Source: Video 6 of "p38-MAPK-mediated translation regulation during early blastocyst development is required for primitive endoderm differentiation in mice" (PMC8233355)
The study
The authors culture mouse preimplantation embryos and block p38-MAPK, a family of stress-activated kinases, with the drug SB220025 from embryonic day (E) 3.5. They then examine blastocyst maturation, including the fluid-filled cavity and the inner cell mass lineages.

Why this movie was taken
It is part of live imaging of blastocyst size and cavity behaviour. It shows one representative embryo, magnified, from F1 hybrid (C57Bl6 × CBA/W) matings, cultured in KSOM medium with amino acids plus SB220025 (20 µM in the paper's inhibition experiments). Companion movies show DMSO (solvent) controls. Embryos sat one per well in a 16-well dish in a PrimoVision imaging system. The view is a single greyscale panel with no fluorescent marker described. The embryo starts inside its surrounding coat, the zona pellucida. Images were taken every 10 min over about 24 h of culture (E3.5 to E4.5); the file has 141 frames. No clock or scale bar is visible in the first and last frames.

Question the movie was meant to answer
How do the size, cavity and overall form of a blastocyst behave over this day of culture when p38-MAPK is inhibited?

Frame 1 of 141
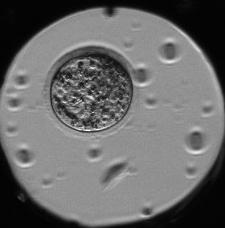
This is a mouse embryo at about E3.5, when an outer epithelium, the trophectoderm, encloses the inner cell mass, which will later sort into epiblast and primitive endoderm. In mouse blastocysts generally, trophectoderm cells pump sodium inward with basolateral Na⁺/K⁺-ATPase, water follows through aquaporins, and tight junctions hold the fluid in. The cavity swells, stretches the epithelium and presses it against the zona pellucida, thinning that coat ahead of hatching. Leaks or dividing cells can cause brief collapses, after which pumping refills the cavity. SB220025 now blocks p38-MAPK, so the movie asks whether this embryo can still build, hold and enlarge its cavity. A deficit could come from weak ion and water transport, leaky junctions or poor cell health, and size alone will not separate these.

At the start, the embryo is round and smooth and already fills its zona: the wall of the coat, seen as a dark band above and a pale rim elsewhere, lies directly against it with no open space between. That suggests it already holds fluid, because a solid ball of cells usually leaves some room. Coarse, granular cytoplasm and overlapping cells cover nearly the whole profile, so I cannot outline a cavity or inner cell mass. There is no sign of hatching, and any drug effect has yet to be shown.

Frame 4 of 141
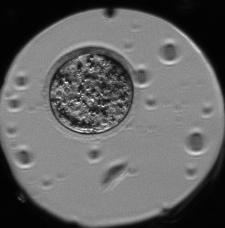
The embryo is probably taking in fluid and swelling slowly, so p38-MAPK inhibition has not stopped expansion at this stage. Over about 30 min its outline widens by roughly 2%, in small steps that all go the same way. If the growth is equal in all directions, that is about 6% more volume. Cell growth would hardly achieve this so quickly, so sodium-driven water entry is the likelier cause. The trophectoderm stays in contact with the zona wall all round, so any further growth has to stretch or thin the coat.

The granular cell texture rearranges between frames, and a pale rim along the lower margin broadens a little. That rim could be stretched trophectoderm or fluid beneath it; I still cannot outline a cavity. The swelling could be first-time cavity growth or refilling after a collapse before recording began, perhaps from handling. The contour stays round and shows no collapse, and without the DMSO control the rate cannot be called normal or slow.

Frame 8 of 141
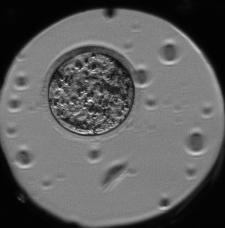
The embryo keeps taking in fluid under p38-MAPK inhibition. Its outline widens by about another 3% over 40 min, in small steps with no setback, at a pace at least as fast as before. Equal growth in all directions would add roughly another tenth in volume, so the outer epithelium is probably still pumping and its junctions are holding most of the fluid. The outer edge of the zona creeps outward as the embryo grows, by about 1% of the embryo's diameter, so the swelling is now stretching the coat and must be under some pressure.

The pale crescent along the lower margin persists through every frame, with granular, darker cell material on its inner side. This fits flattened trophectoderm or a thin fluid layer beneath it, but no distinct cavity or inner cell mass can be traced. The shifting texture elsewhere could reflect cell movement or focus, and shows neither division nor death. Expansion without collapse also leaves refilling possible.

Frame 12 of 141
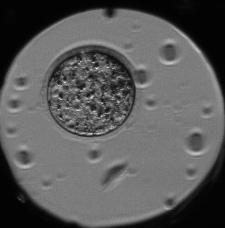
The embryo is still swelling, but more slowly. Its outline widens by about 2% over 40 min, perhaps 6–7% in volume if growth is equal in all directions, with no clear step back. The trophectoderm is thus probably still driving net fluid entry with p38-MAPK inhibited. The slowing could mean weaker pumping, more leak or rising resistance from the stretched epithelium and coat, but it is close to what I can measure.

The zona's outer edge keeps moving outward, by about half as much as in the previous 40 min, in step with the slower growth. The embryo is therefore still pushing on its coat.

The cells now look more evenly spread: the dark patch on one side breaks up, and granular material encroaches on the pale crescent along the lower margin, which thins. That argues against a stable fluid pocket there. Dark spots scattered across the embryo could be trophectoderm seen face-on as it flattens over a growing cavity, though focus could contribute and no cavity boundary or inner cell mass is visible.

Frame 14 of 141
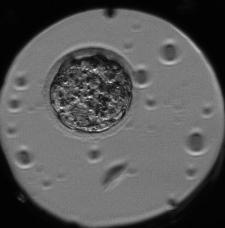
The embryo collapses for the first time, losing in under 10 minutes roughly what it gained over the previous two hours. It was still full and smoothly round 10 minutes ago, then its width fell by about 7% and its height by a little more, perhaps a fifth of its volume. Pumps that merely slowed could not shrink it this fast, so fluid probably escaped through a breach between trophectoderm cells. This also means a substantial cavity was very likely present earlier, although I could not outline it.

With tension released, the upper surface becomes lumpy and pulls away from the zona, probably as stretched trophectoderm cells recoil and thicken. The zona springs back at the same moment, giving up all the outward movement it had made since the start, so it had been carrying load from the embryo.

Junctions may have yielded to rising pressure or loosened around a dividing cell, though I see no division. Control blastocysts collapse too, including the magnified DMSO companion, so one event does not implicate p38 inhibition; refilling will be the test.

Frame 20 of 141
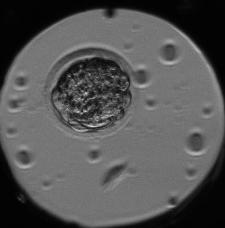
The embryo finishes its collapse, partly refills, then appears to lose fluid again. It shrinks for another 10 minutes, losing a further 5% or so of its width, so the first loss was not over when I described it. Deep clefts open between bulging surface cells, as expected when a stretched trophectoderm loses tension and its cells round up.

Over the next 40 minutes, the embryo widens by about 4% and many clefts flatten. The leak has therefore probably resealed enough for pumping to outpace it, so p38-MAPK inhibition has not abolished recovery. A notched, rounded cell on the right flank stays prominent throughout, so smoothing is incomplete.

In the last 10 minutes, the upper surface retreats from the zona and height drops by about 4%. Pale, thin-walled bulges now separate from the granular mass along the lower left margin; they could be swollen trophectoderm cells or residual fluid pockets. A resealed junction giving way again is plausible, but contraction or rotation could contribute.

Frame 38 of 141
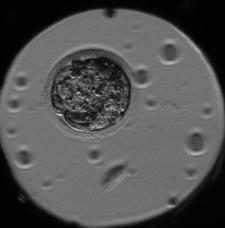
The embryo spends these three hours cycling without net growth: fluid gains are cancelled by one sharp renewed loss. For more than an hour its size barely changes. Then, between two frames 10 minutes apart, it narrows by about 5–6% with little change in height, and its margin becomes angular and lobed. A step this abrupt is best explained by a second, smaller leak, perhaps a tenth of the volume, though contraction could contribute. Over the next 80 minutes it regains that width. Its right flank rounds out as the notched cell there flattens into the contour, as expected when returning fluid stretches the trophectoderm.

The pumps and seals therefore still work at least intermittently with p38-MAPK inhibited, but the embryo does not regain its pre-collapse size and a space beneath the upper zona stays open. This leak opened at a size well below that of the first collapse, so high stretch is not always needed. Smoothing is uneven: a cleft sharpens at the lower left and a small dark knob protrudes at the upper edge, perhaps a rounded or poorly integrated cell. No large clear cavity or distinct inner cell mass is visible. Weak pumping and repeated leakage both remain possible.

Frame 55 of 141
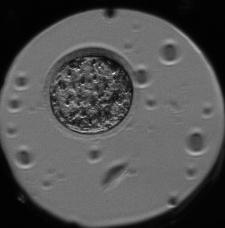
The embryo breaks out of its stalemate: after a small drop and a long pause it refills strongly. It narrows by about 2–3% in the first 10 minutes, probably another small leak, and then stays near that size, with angular flanks, for over an hour, dipping only briefly near the end. Pumping and leakage are roughly balanced in this time. It then widens by up to 10% in about 80 minutes, perhaps a quarter to a third in volume, faster than at the start. The trophectoderm can therefore still pump well with p38-MAPK inhibited, which favours leakage over weak pumping for the earlier stall, although a slack epithelium also fills more easily.

Returning pressure appears to stretch the surface cells flat: the lower-left cleft and upper knob disappear, so the knob was probably a rounded cell rather than an excluded one. Evenly scattered dark spots again suggest flattened trophectoderm seen face-on. The space under the upper zona closes as the embryo meets the coat again, and the zona's outer edge starts to move outward, so load is returning. No cavity boundary or inner cell mass is distinguishable.

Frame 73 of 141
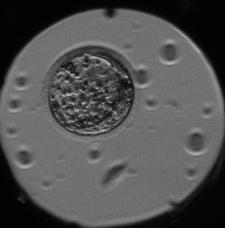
The embryo fills until it presses on its coat, then enters a sawtooth of small leaks and refills. Its width grows by about 3% in the first 30 minutes, perhaps a tenth in volume. It then loses a little fluid abruptly four times, at intervals of 30–50 minutes: its width drops by under 1%, about 2%, about 4% and about 1%, each time within 10 minutes, and climbs back before or around the next drop. The net result is a plateau a few per cent below its pre-collapse width.

The zona moves with every cycle, creeping outward as the embryo fills and springing inward at each drop. This shows that the embryo fills and loads its coat, and that the drops are real losses of pressure rather than focus changes. Steady pumping against seals that repeatedly give way and reseal would produce this pattern; brief contractions that squeeze fluid out would look similar. With p38-MAPK inhibited, pumping is clearly working, and leakage under load is the likelier limit on size.

Late on, a smooth pale arc appears beneath the upper right margin, while dark cells cluster beside an indentation at the upper left. The arc could be thin trophectoderm over fluid or an edge pulling inward. Neither reveals the cavity or inner cell mass.

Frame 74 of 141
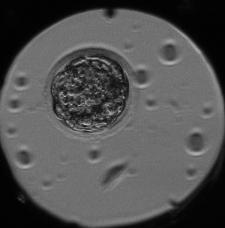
The embryo collapses again in one step: within 10 minutes its width falls by about 9% and its height by about 7%, perhaps a fifth to a quarter of its volume. A loss this fast needs an escape route between trophectoderm cells, so fluid held through the previous three hours probably burst out through a failed junction. It follows a run of small, quickly recovered leaks, and like them starts when the coat is stretched. The refilled epithelium could therefore seal, but not durably, with p38-MAPK inhibited. The total loss is smaller than in the first collapse, which continued for a second 10 minutes.

The smooth flanks become lobed, with notches along the left side, and the cell texture turns denser and darker as the slack epithelium probably recoils and thickens. A gap opens along the right and lower margins, where the embryo had pressed against the zona, and the zona's upper edge springs inward. This supports zona back-pressure contributing to the plateau.

The earlier indentation and uneven tension may have marked a weak site, but I cannot locate the breach. Rising pressure or a dividing cell could have opened it; no division is visible.

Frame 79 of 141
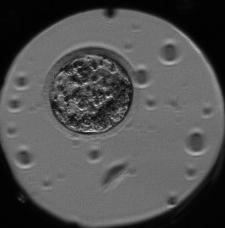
The embryo reseals and refills quickly. Its size barely changes for the first 10 minutes, then it swells steadily, and by 50 minutes it has gained about 7% in width and 5% in height, perhaps a fifth in volume. That restores well over half of what the collapse removed. Unlike the first collapse, this one shows no continuing loss, and the refill is faster and uninterrupted. The breach was therefore probably brief, and the trophectoderm can still pump strongly with p38-MAPK inhibited. This again favours intermittent junction failure over weak transport as the limit on size, although a slack epithelium also fills easily.

The notches on the left flank smooth out within about half an hour, and the dark spots spread apart, as expected if returning pressure flattens the rounded surface cells. The embryo moves back against the zona along its right and lower margins, and the zona's upper edge shifts slightly outward, so load is probably returning. No cavity boundary or inner cell mass can be traced.

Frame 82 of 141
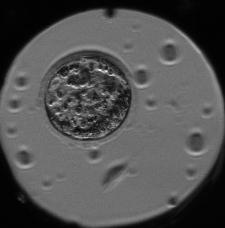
The embryo keeps refilling, and it has now regained about all the volume lost in the second collapse within roughly 80 minutes. Its width grows by a further 3–4% over 30 minutes, perhaps a tenth in volume, with no setback. The trophectoderm is therefore probably pumping strongly and is well sealed for now, despite p38-MAPK inhibition. This recovery is much quicker than the one after the first collapse.

As the embryo fills, a dark cell group below the upper left margin gains a sharper lower border, and a smoother area appears beside it under a pale arc at the upper right. A similar cluster and arc appeared just before the second collapse, so both may mark anatomy revealed by expansion: possibly inner cell mass beside a fluid space, or merely folded trophectoderm.

The embryo and zona shift together in the last 10 minutes, probably a passive displacement. The embryo lies against the zona wall again, and there is no hatching.

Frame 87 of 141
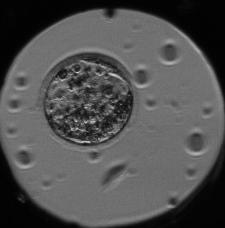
The embryo keeps filling, but more slowly, and it now slightly exceeds its size before the second collapse. Its width grows by about 3% over 50 minutes, perhaps 8% in volume, with no clear setback. The trophectoderm is therefore still sealed and pumping net fluid with p38-MAPK inhibited. The slowing fits a tightening epithelium and returning zona back-pressure, though pumping could also be easing or a slow leak starting. At the lower margin the embryo pushes closer to the zona's outer edge, so the coat may be thinning locally; above, the coat's wall lies against it.

Rounded dark cells along the upper margin spread apart, as expected if the trophectoderm is being stretched. The dark group beneath them holds its sharp lower border for about 40 minutes, then blurs as the embryo shifts, so its identity as inner cell mass stays uncertain. The upper right margin flattens under a sharper pale arc, resembling the state before the second collapse, but no leak is visible yet.

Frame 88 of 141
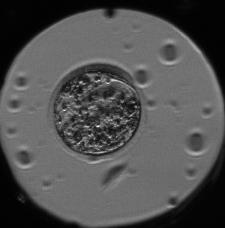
The embryo is moved and shrinks a little at the same time. It and its zona travel together by about a sixth of the embryo's diameter within 10 minutes. A mouse embryo at this stage has no means of swimming, so this is probably passive, from fluid flow or a jolt to the dish.

The embryo also measures about 3% smaller in width, perhaps 7–8% in volume. A small leak could explain this and would interrupt the refill, as happened several times before the second collapse, but rotation or refocusing after the move could too. The trophectoderm stays smooth and rounded against the zona, without the lobes and clefts of the larger collapses, so no major breach is evident with p38-MAPK inhibited.

The pale arc at the upper right now looks longer, with a smoother area and dark material beneath it. This fits thin trophectoderm over fluid, though a turned embryo could simply expose more of it. There is no hatching.

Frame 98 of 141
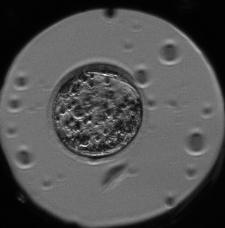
The embryo loses slightly more fluid, then steadily refills to a new maximum, so pumping once more outpaces loss with p38-MAPK inhibited. Its width slips by a further 2% in the first 10 minutes, hardly recovers for 40 minutes, and then grows by about 4% in the rest of the interval. That more than makes up the dip seen at the displacement. Because the dip lasted well beyond the jolt, a small leak or pause in filling now looks likelier than brief defocus, though a lasting change in orientation remains possible. The zona's upper edge again creeps outward late on, so the embryo is loading its coat.

Individual dark cells or nuclei stand out more and lie farther apart, consistent with the trophectoderm flattening as pressure returns. A smoother area widens beneath the persistent pale arc at the upper right, while dense granular material gathers along the lower right. This could be a cavity beside inner cell mass, but overlapping trophectoderm would look similar. A straight, bright ridge sharpens at the upper margin, probably a stretched or folded edge. There is no large collapse or hatching.

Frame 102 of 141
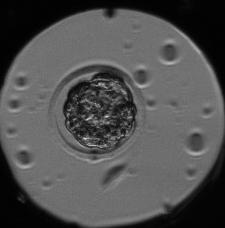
The embryo undergoes its third large collapse, the biggest so far, after a small leak that it partly repaired. It loses about 2% of its width 20 minutes before, as the zona draws in slightly, then starts to refill. Within the last 10 minutes its width falls by about 18% and its height by about 10%, perhaps 40% of its volume. So much loss implies that it had held a large cavity even though no boundary could be traced. Fluid probably escaped through a failed trophectoderm junction, so with p38-MAPK inhibited the epithelium again refilled well but did not stay sealed. The trigger is not visible; the small leak just before suggests a seal already near its limit.

The flattened surface recoils into dark, rounded lobes, including a cap at the upper margin. The long pale arc at the upper right is lost, supporting its reading as thin trophectoderm stretched over fluid.

A clear space opens around most of the embryo, and the zona draws in and looks thicker, as if unloaded. Its wall is now plainly visible as a dark band above and a paler ring elsewhere, separated from the embryo by this new space.

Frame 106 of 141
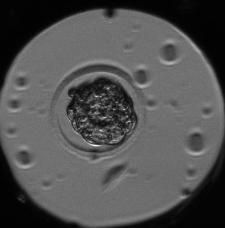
The embryo keeps losing fluid after its third collapse and then stalls without refilling. Most of the further loss comes in the first 10 minutes; by 40 minutes its width is down about 4% and its height about 10%, perhaps 15–20% more volume. After the second collapse it was already swelling by this time, so the breach may still be leaking, or pumping may be weaker with p38-MAPK inhibited; the frames cannot separate these.

The slack trophectoderm bulges into lobes divided by clefts, and a dark transverse furrow marks off a lower lobe. Two knobs emerge along the upper margin: one stands out by 20 minutes, shrinks and merges back by 40, while the left one persists. The transient knob was probably a rounded cell or a bleb pushed out as the surface recoiled, rather than lost material; division cannot be excluded. The zona keeps the size it took at the collapse, as expected now that nothing loads it, and remains unbreached.

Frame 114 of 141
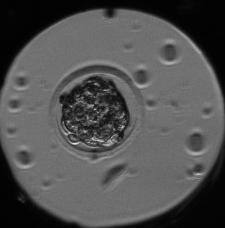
The embryo stays mostly deflated two hours after its third collapse, with perhaps the first sign of refilling. For about 40 minutes it shows no sustained growth and its height dips slightly. Over the next 40 minutes its height rises by about 8% while its width barely changes. Some fluid may be returning, but growth in one direction could equally be rotation or reshaping, as the embryo also moves left within a stationary zona. By this time after the second collapse it had fully refilled, so with p38-MAPK inhibited its pumping, sealing or both now recover less well.

A pale bulge appears at the lower right within 30 minutes and persists, and a rounder, clear-looking one swells at the lower left near the end. Fluid may be gathering in small pockets, or individual trophectoderm cells may be swelling or blebbing. The transverse furrow fades, so it was probably a temporary fold. The left knob flattens briefly, then protrudes again, still attached; its fate is unclear.

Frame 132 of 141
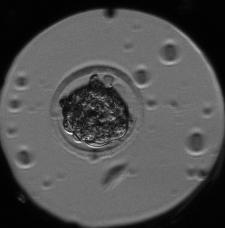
The embryo does begin to refill, then loses the fluid again in a further, smaller collapse. Over the first hour a pale, thin-walled dome rises at the upper margin until it touches the zona. It is the clearest fluid space so far, probably cavity under stretched trophectoderm, which supports my earlier suspicion of returning fluid. The dome then vanishes within a single 10-minute step, and width and height each drop by about 8–10%, leaving a dense mass that soon becomes peaked. With p38-MAPK inhibited, the epithelium thus still pumps but fails at a smaller volume than before, pointing again to poor sealing.

Over the remaining two hours the embryo hardly refills. Its profile grows by only a few per cent, and most of its apparent widening late on comes from a knob pushing out on the left and material on the right flank; no new dome forms. The lower-left bulge merges into the contour early on. A dark knob and a clear, round vesicle appear at the top within the last hour, and a pale bulge swells on the right flank in one frame and is gone in the next. These are perhaps blebs, or swollen, loosening trophectoderm cells; cell death is possible but unproven. The zona remains unbreached.

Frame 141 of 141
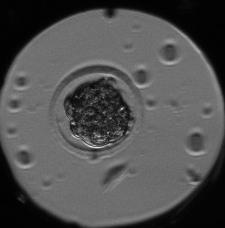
The embryo ends the day shrunken: for about 50 minutes it holds roughly steady, then loses volume abruptly instead of finishing its refill. Its lower left lobes first flatten slightly, as if a little fluid were returning. Within the next 10 minutes its width drops by about a tenth, with a smaller loss of height, and its left flank pulls away from the zona. Another small leak is likely, though contraction or rotation could contribute, and nothing refills over the last 30 minutes.

The dark upper knob and left corner retract during this shrinkage, so they were probably attached cells. The clear vesicle shrinks into a low cap, which suggests a reversible bleb, but a new pale bulge appears on the left, and the right flank stays ragged with small protrusions; dying cells remain possible.

The embryo finishes with a profile about a third smaller than at the start, within an unbreached zona. With p38-MAPK inhibited, its recoveries were uneven: slow after the first collapse, fast after the second and never complete after the third. Failing seals plus declining pumping or cell health could explain this. One embryo without its control cannot separate these.

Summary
In mouse blastocysts generally, trophectoderm cells pump sodium inward, water follows, and tight junctions hold the fluid; volume reflects pumping against leakage and the zona's resistance. Under p38-MAPK inhibition, this embryo fills its coat from the start, so it was probably already cavitated. It swelled and stretched the zona for two hours, then collapsed at about 2 h 10 min and went on shrinking for 10 minutes more. It stalled for hours, with a smaller leak at 4 h 40 min, until it refilled strongly between about 7 h 50 min and 9.5 h. Pressed against the zona, it then lost and regained a little fluid four times before a second collapse at 12 h 10 min. It regained that volume within about 80 minutes and reached its largest size at about 16 h 20 min. A third, larger collapse at 16 h 50 min was never repaired: the surface stayed lobed, and one clear fluid dome rose, then vanished by 20 h. A final loss at 22 h 50 min left it dense and irregular.

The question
The movie answers this partly. This inhibited embryo expands, but not durably: it ends about 15% narrower than it began, with a profile about a third smaller and perhaps 40% less volume, unhatched. Compare frames 1, 99 and 141. Collapse and recovery show in frames 13–20, 58–82 and 98–141; form goes from smooth and round to lobed whenever much fluid is lost. Cavity size must be inferred, because its boundary and the inner cell mass are not traceable, apart from the late dome. The magnified DMSO companion also collapses, but refills each time, keeps a clear cavity and ends with nearly twice its starting profile. Collapse alone is therefore not the difference; failure to make lasting gains is. That is one embryo against one, and other treated embryos in the companion wells still hold cavities at the end. In other work, SB220025 reduced blastocyst expansion and hatching, let dextran into the cavity and disturbed the junction protein TJP1 after 12 and 24 h, while cell death rose only by 24 h [PMC3617173]. Leaky seals followed by failing health would fit this movie, which measures neither.

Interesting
First, the plateau from 9.5 to 12 h is a sawtooth: small losses every 30–50 minutes, each with an inward spring of the zona, ending in a large one. Seals may yield when the coat is stretched, or contractions or dividing cells may open them. The rhythm is clear; the cause is not, and the leak at 4 h 40 min began in a slack embryo, so tension cannot be the only trigger. Junction imaging with cavity-pressure measurements would test it.

Second, recovery was slow after the first collapse, fast after the second and incomplete after the third. Persistent leakage, failing pumps or drug toxicity could explain the last; I am fairly sure of the pattern, not its cause. The passive displacement at 14.5 h is a possible confounder. Drug washout, ouabain-sensitive pumping assays and death markers, in undisturbed embryos with DMSO controls, would help.

Third, knobs and vesicles appeared on the slack surface, and several retracted. Reversible blebs from a contracting cortex seem plausible, with moderate confidence at best; rounded or dying cells remain possible. Membrane and myosin reporters with a viability dye could distinguish them.

